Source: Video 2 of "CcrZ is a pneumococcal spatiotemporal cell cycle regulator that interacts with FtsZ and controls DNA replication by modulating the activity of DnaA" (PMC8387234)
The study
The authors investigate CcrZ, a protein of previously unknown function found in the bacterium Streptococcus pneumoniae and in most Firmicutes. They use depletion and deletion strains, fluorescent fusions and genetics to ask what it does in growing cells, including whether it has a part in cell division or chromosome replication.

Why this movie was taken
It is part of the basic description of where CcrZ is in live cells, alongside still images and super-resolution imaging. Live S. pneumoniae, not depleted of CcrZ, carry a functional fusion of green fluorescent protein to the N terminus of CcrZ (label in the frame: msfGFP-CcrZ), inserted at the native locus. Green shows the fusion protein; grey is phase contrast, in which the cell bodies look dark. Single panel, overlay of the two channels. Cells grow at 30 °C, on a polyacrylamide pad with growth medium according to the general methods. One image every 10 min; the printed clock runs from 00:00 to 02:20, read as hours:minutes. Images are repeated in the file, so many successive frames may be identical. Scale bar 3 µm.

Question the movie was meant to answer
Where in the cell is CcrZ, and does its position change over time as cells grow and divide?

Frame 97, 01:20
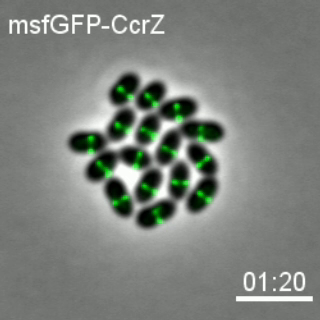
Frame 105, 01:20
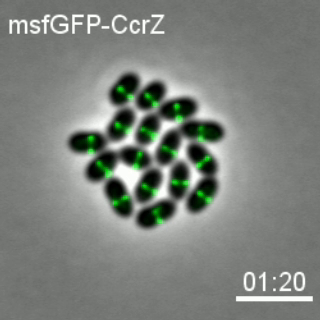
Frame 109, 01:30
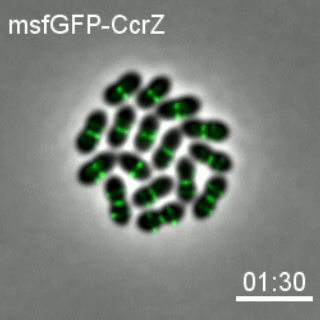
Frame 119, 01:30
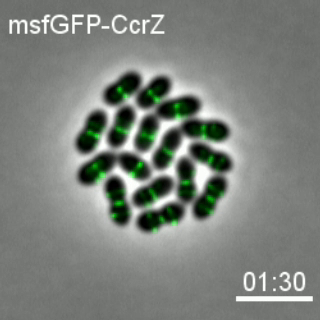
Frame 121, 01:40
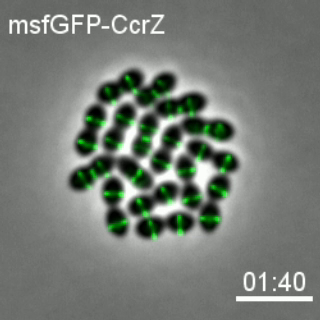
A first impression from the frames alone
A lineage that starts ahead falls behind when its CcrZ becomes hazy, and the poor focusing lasts into the next generation. Seen: by position-based tracking, this cell comes from the most advanced division at 00:50. It is among the longest cells at 01:10 to 01:20. At 01:20 its msfGFP-CcrZ band dims and haze spreads into one half. At 01:40 it still has a strong septal band, while its apparent sister has already become a deeply pinched pair. Septal signal is lost only between 01:50 and 02:00. At 02:20 one daughter is still diffuse, the other has a band with haze, and neither has divided. Established: slow or uneven FtsZ-ring assembly delays division, and CcrZ has been linked to both FtsZ and replication initiation. Inference: a long cell should be early if size alone set the timing, so poor focusing of CcrZ, or a chromosome or FtsZ problem upstream of it, may be delaying division. A ring tilted out of the focal plane could give the haze, but tilt alone would not explain the delay.

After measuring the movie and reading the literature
One cell family rebuilds its division rings slowly
In 1 of 16 tracked bacterial lineages in one movie, a cell-cycle protein stayed hazy for about 40 minutes instead of quickly forming two sharp new rings, and that cell went from the longest to one of the last three to clear its old division site.

Said first: the causal claim failed the test I could run. Among the other 15 lineages haze did not predict constriction, and lineage 4 was hazier at 01:40 yet cleared its septum by 01:50. FtsZ, DNA and depth are not in this movie, so cause is untested.

In growing pneumococci CcrZ forms a ring at the division site, leaves as the septum closes, and reappears as two rings at the daughters' equators. The question was whether one outer lineage departs from this.

What the reader described is there. Of 16 lineages tracked from 01:00, this one came from the most advanced pair at 00:50 and was longest at 01:10 and 01:20, then seventh at 01:40. Its area growth from 01:20 to 01:40 was the slowest of 16. At 01:20 its band was the dimmest and its haze the highest. At 01:50 it was one of 3 of 16 with strong septal signal, while its sister had lost it by 01:40.

How unusual is it? Moderately. The early haze fits its length: 3 of 10 and 1 of 5 matched cell-images were as hazy. At about 50 px long, none of 7 was, nor any in wider or narrower windows. Its haze lasted longest of 16 at four of five cut-offs, but only by one 10-min image, and tied at the fifth. Both daughters were the haziest non-dividing cells at 01:50 and 02:00, and unexceptional by 02:20. They shared CcrZ about 2.5 to 1, the largest imbalance at 01:50 and 02:00. That neither had divided by 02:20 says little, 20-30 min after septal loss.

Defocus is unlikely: phase edges are sharp and the inner daughter lies flat. CcrZ amount per area is normal.

I favour the slow end of ordinary ring relocation; a specific FtsZ-assembly shortfall is close behind. Supporting the latter, CcrZ depends on FtsZ, FtsZ depletion gives patchy CcrZ, and published depletion work shows a ring partner held at old septa. In Video 3 CcrZ and FtsZ become hazy together in a normal division and recover in 20-30 min; their overall correlation is 0.60, but inconsistent within frames. No prolonged case appears there (0 of 1 movie).

The paper reports nothing on such a lineage. It is a real single-lineage oddity and an ordinary explanation suffices.

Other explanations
1) A specific shortfall in FtsZ-ring assembly upstream of CcrZ, about 33%. For: total CcrZ per area normal (37.7 against 38.1); the old septum stays focused while equators do not; CcrZ needs FtsZ; FtsZ depletion in Video 5 gives patchy CcrZ. Against: FtsZ unseen here. In Video 3 CcrZ and FtsZ haze correlate overall (rho 0.60, 188 cell-images) but within frames run from -0.83 to 0.68, positive only in later frames.
2) Replication or chromosome fault upstream, about 10%. For: dnaATS and ccrZ loss mislocalise FtsZ. Against: no DNA marker here; no extra septa seen.
3) Ring tilt or focus as main cause, about 7%. Against: phase edges are as sharp as others (mother 23.6-24.6 against 22.5-24.1; daughters 21.6-24.5 against about 20); the hazy inner daughter lies flat (about 27 x 16 px); tilt cannot slow growth. No z-stack, so not excluded.
4) Display or compression, about 3%: blocky 8-bit overlay, but same-frame neighbours are sharp.
5) Poor CcrZ focus itself causing the delay, about 2%: haze does not predict delay in the other 15 lineages; lineage 4 is a direct counterexample.

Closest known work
Nearest: PMC8687745 (opened, passages): on EzrA or FtsZ depletion in pneumococcus FtsZ is diffuse or twisted, and under FtsZ depletion EzrA stays at old septa and does not reach daughter equators. Same kind of pattern; differs in being depletion, with CcrZ not imaged.
PMC8387234 (source, opened): same fusion; CcrZ diffuse on imposed FtsZ depletion.
PMC6386697 (opened, passages): normal movement of nascent FtsZ/FtsA/EzrA rings out of the septum, with residual EzrA and FtsA left there.
Abstract only, not opened: PMC10504268 (E. coli, disturbed FtsZ-ring formation delays division), PMC7576201 (wide E. coli divide more slowly), PMC9135335 (CcrZ kinase, B. subtilis).
Left as new: one spontaneous, mild, prolonged case in an unperturbed cell, with unequal sharing of CcrZ.

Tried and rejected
Size sets timing: not supported (rho 0.27, p 0.31; target residual -1.4 SD).
Haze predicts delay: not supported (rho 0.23, p 0.41); lineage 4 is hazier and on time.
Loss of CcrZ: rejected. Defocus: not supported.
My earlier statement that normal relocation takes 10-20 min while the target stands far apart was too strong: counted, the target is longest by one image at most cut-offs and tied at the strictest.
A first look at Video 3 found no run of hazy images; counting found one of 3 images, which turned out to be a normal division.
Cannot be run: FtsZ or DNA in this lineage, z-stack, follow-up after 02:20.
Limits: 10-min sampling, 8-bit overlay, chroma compression, crowding and halo at cell edges, n=1.

